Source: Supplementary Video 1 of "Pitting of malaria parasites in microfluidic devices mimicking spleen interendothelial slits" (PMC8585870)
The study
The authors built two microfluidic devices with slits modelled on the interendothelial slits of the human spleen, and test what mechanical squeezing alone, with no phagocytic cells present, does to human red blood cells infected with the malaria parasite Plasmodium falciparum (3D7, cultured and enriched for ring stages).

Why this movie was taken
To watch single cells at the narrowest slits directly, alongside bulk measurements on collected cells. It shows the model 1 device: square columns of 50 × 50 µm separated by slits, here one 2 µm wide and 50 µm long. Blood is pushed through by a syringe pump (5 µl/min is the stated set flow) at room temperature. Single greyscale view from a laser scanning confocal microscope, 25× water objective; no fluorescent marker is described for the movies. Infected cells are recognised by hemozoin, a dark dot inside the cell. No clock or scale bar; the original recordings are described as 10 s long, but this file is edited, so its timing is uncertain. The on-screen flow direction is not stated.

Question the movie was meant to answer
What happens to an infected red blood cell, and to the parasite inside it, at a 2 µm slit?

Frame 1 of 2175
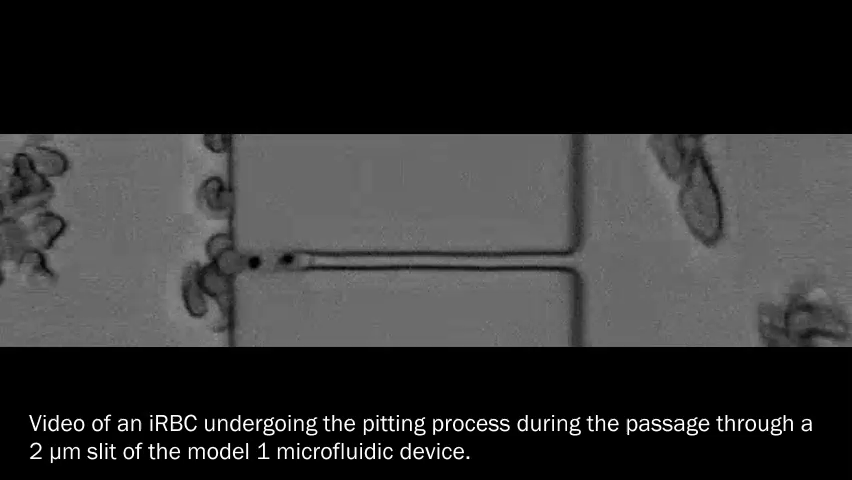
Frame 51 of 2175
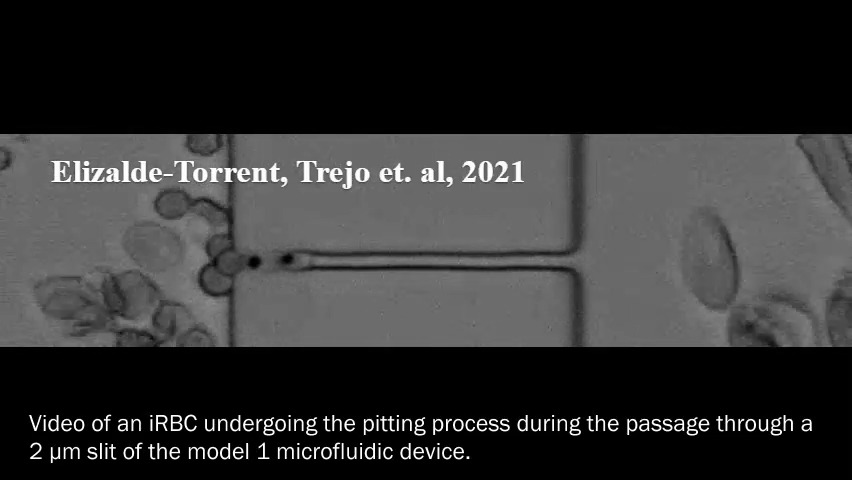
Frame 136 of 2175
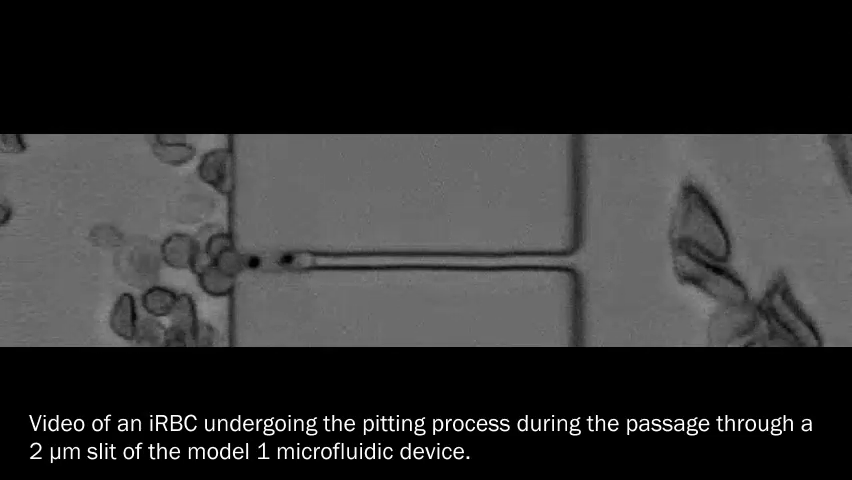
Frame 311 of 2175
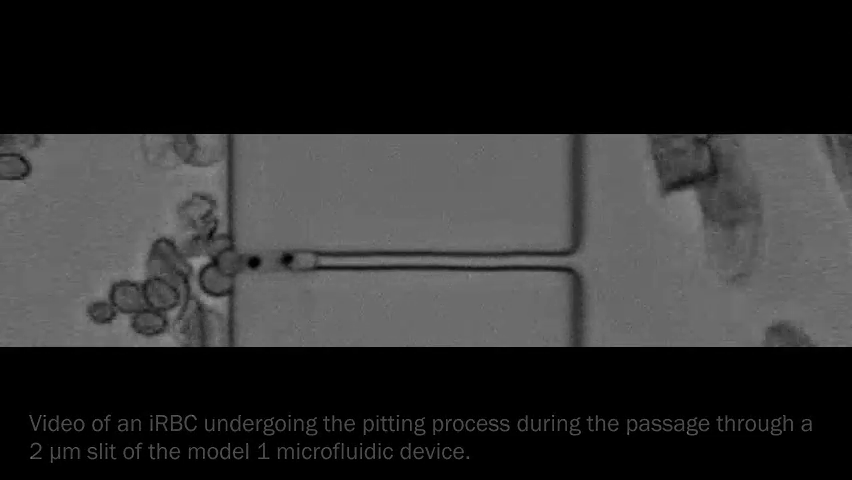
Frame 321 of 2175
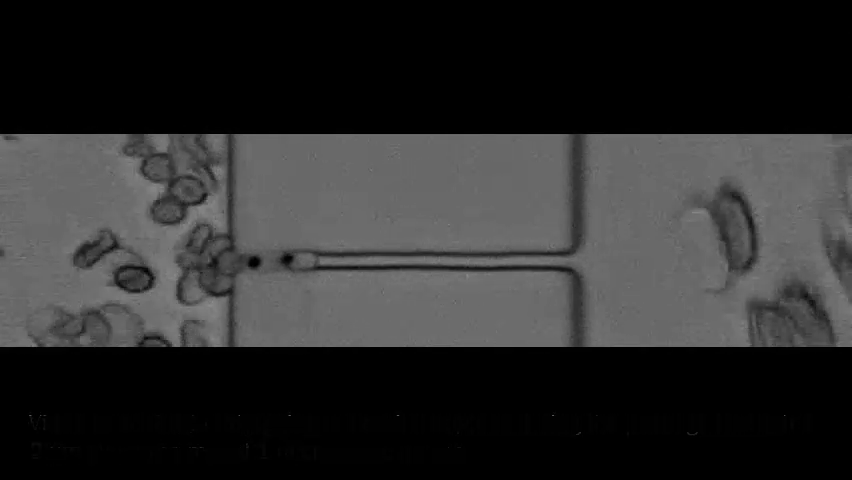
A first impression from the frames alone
The plug behind the parasites outlasts pitting, so the host may have been divided or a second cell may have helped. A rounded body stays lodged behind the rear dot before, during and after release, tapering into the slit, with little change in size or contrast. If it is the host's own rear, the event was a division leaving parasites between two host parts, not simple deparasitization. If it is a second cell, it may have helped wedge the parasites and transmit pressure. Either reading changes what 'pitting' means for this event.

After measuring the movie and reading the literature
Jammed cell outlasts release; tearing possible, not shown
In one filmed event, a cell body jammed in the slit mouth stays unchanged while a small dot-free body slips away downstream and another small body comes loose upstream at about the same time, so a cell may have been torn in two, but small whole cells are also common and no membrane link was seen.

What cannot be tested comes first. Division needs a membrane traced past both dots; this movie has no membrane marker or depth, and it is one event. A rerun size test was partly against division.

The observation is confirmed. A rounded body sits in the slit mouth and tapers onto the rear dot. Its brightness is 65-69 in all 21 blocks before release and 68-69 in all 7 after, and its rear edge shifts by only a few pixels. No splice or drift explains this.

The plug shows no recoil, paling or size change at release, so it is probably not the host's rear (inference). It is also not generally needed to hold a dark object: in movie 2 the object stays with nothing behind it. Pushing by the plug is untested.

Three bodies, not one, sit at the mouth. The small upper one stayed pinned for about 1,630 frames. The lobe broke free between frames 1629 and 1633; the upper body began to lift by about 1641, was a closed ring at 1657 and was gone by 1661. This timing is seen; its cause is not. A shared jolt from crowding cells, or a push from the creeping lower body, would also fit.

Size is ambiguous. In the slit the released body is 7-10 µm² over four thresholds. Round free bodies have medians of 21-27 µm². But leaving the slit the body measures 9-17 µm², and with flatter shapes allowed 16-47 of 70-127 free detections are 10 µm² or less. Fig. S1 shows small dense cells too. The shrinking of the upper body as the lobe grows fails detrending, p = 0.11. I put division at about 30%, a small cell passing already lodged objects also at 30%, the authors' reading at 25% and plug-as-rear at 15%.

In movie 2, if the edit kept time order, the dark object is bare at frame 1153, a cell spans the slit from 1156, and it is bare again at 1210. In that 1 of 2 movies, a dot that stays does not show that the last cell to leave had held it.

Fig. 7 pictures the plug and both small events without comment. Fig. 6 supports parasite loss in bulk and is not challenged here. The nearest paper, a simulation, has a held inclusion and a breaking tail but nearly the whole cell passes. New here is only the filmed body that outlasts release and a possible upstream loss. Membrane and DNA dyes with depth imaging over many events would decide.

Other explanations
1. A small whole cell, or an earlier fragment, slid past dark objects it never contained, about 30%. For: small bodies are common. In movie 2 the dark object is bare at frame 1153, a cell spans the slit at 1156-1207, and it is bare again at 1210; frame 1153 has no close duplicate (nearest 7.6, ordinary consecutive frames about 8). Against: the file is edited so order is not certain, and movie 1 never shows the dots bare first. Seen in 1 of 2 movies.

2. Deparasitization of one cell that leaves nearly whole (authors), about 25%. For: dot-free body leaves, dots stay; DAPI-negative RESA-high events rise after the chip. Against: 7-10 µm² in the slit; grey material stays between the dots. Cytometry does not measure this event.

3. Plug is the host's own rear (first reader, option 1), about 15%. For: it tapers onto the rear dot without a visible gap. Against: no recoil, paling or size change at release.

4. Second cell wedging or pushing (first reader, option 2). Not needed for holding in movie 2, where the object stays bare; a pushing role in movie 1 is untested: no pressure reading, no unplugged match.

5. Splice, repeat or drift in movie 1: rejected.

The division, 1, 2 and 3 shares sum to 100%; the 70% for a bystander plug is a separate question.

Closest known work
Nearest, opened: PMC8584971, simulation. A rigid inclusion is held at a slit while the reticulocyte passes, drawn into a bilayer tail that breaks; a normal cell forms a dumbbell whose upstream bulge shrinks. Same: particle held without macrophages, neck break. Different: nearly the whole cell passes, one cell only. What is left as new: a cell body that stays jammed behind the retained dots through a filmed release, and possibly a second small body leaving upstream.

PMC8585870 (source, opened): same event, not discussed.
PMC1552078 (passages opened): pitting with macrophages, membrane loss, spherocytes; no slit imaging.
PMC5324257 (passages opened): review; pitting leaves the cell intact.
PMC9963977 (passages opened): sickle cells block slits and congest upstream; fragmentation is inside macrophages.
PMC2963217 (not opened, abstract only): beads retain infected cells.
Mechanical tearing of red cells is established knowledge.

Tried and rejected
- First report's "about a third of a cell" rested on one threshold and a round-only filter. Rerun widens it, so the claim is narrowed.
- Wall-brightness segmentation of the released body failed.
- Plug or lower body feeding the lobe: no decrease.
- Upper body feeding the lobe: detrended p = 0.11, not accepted.
- Movie 2 frame 1153 as a copied later frame: no match; reordering not excluded.
- An empty neighbouring slit as control for the plug outline: not available in the field.

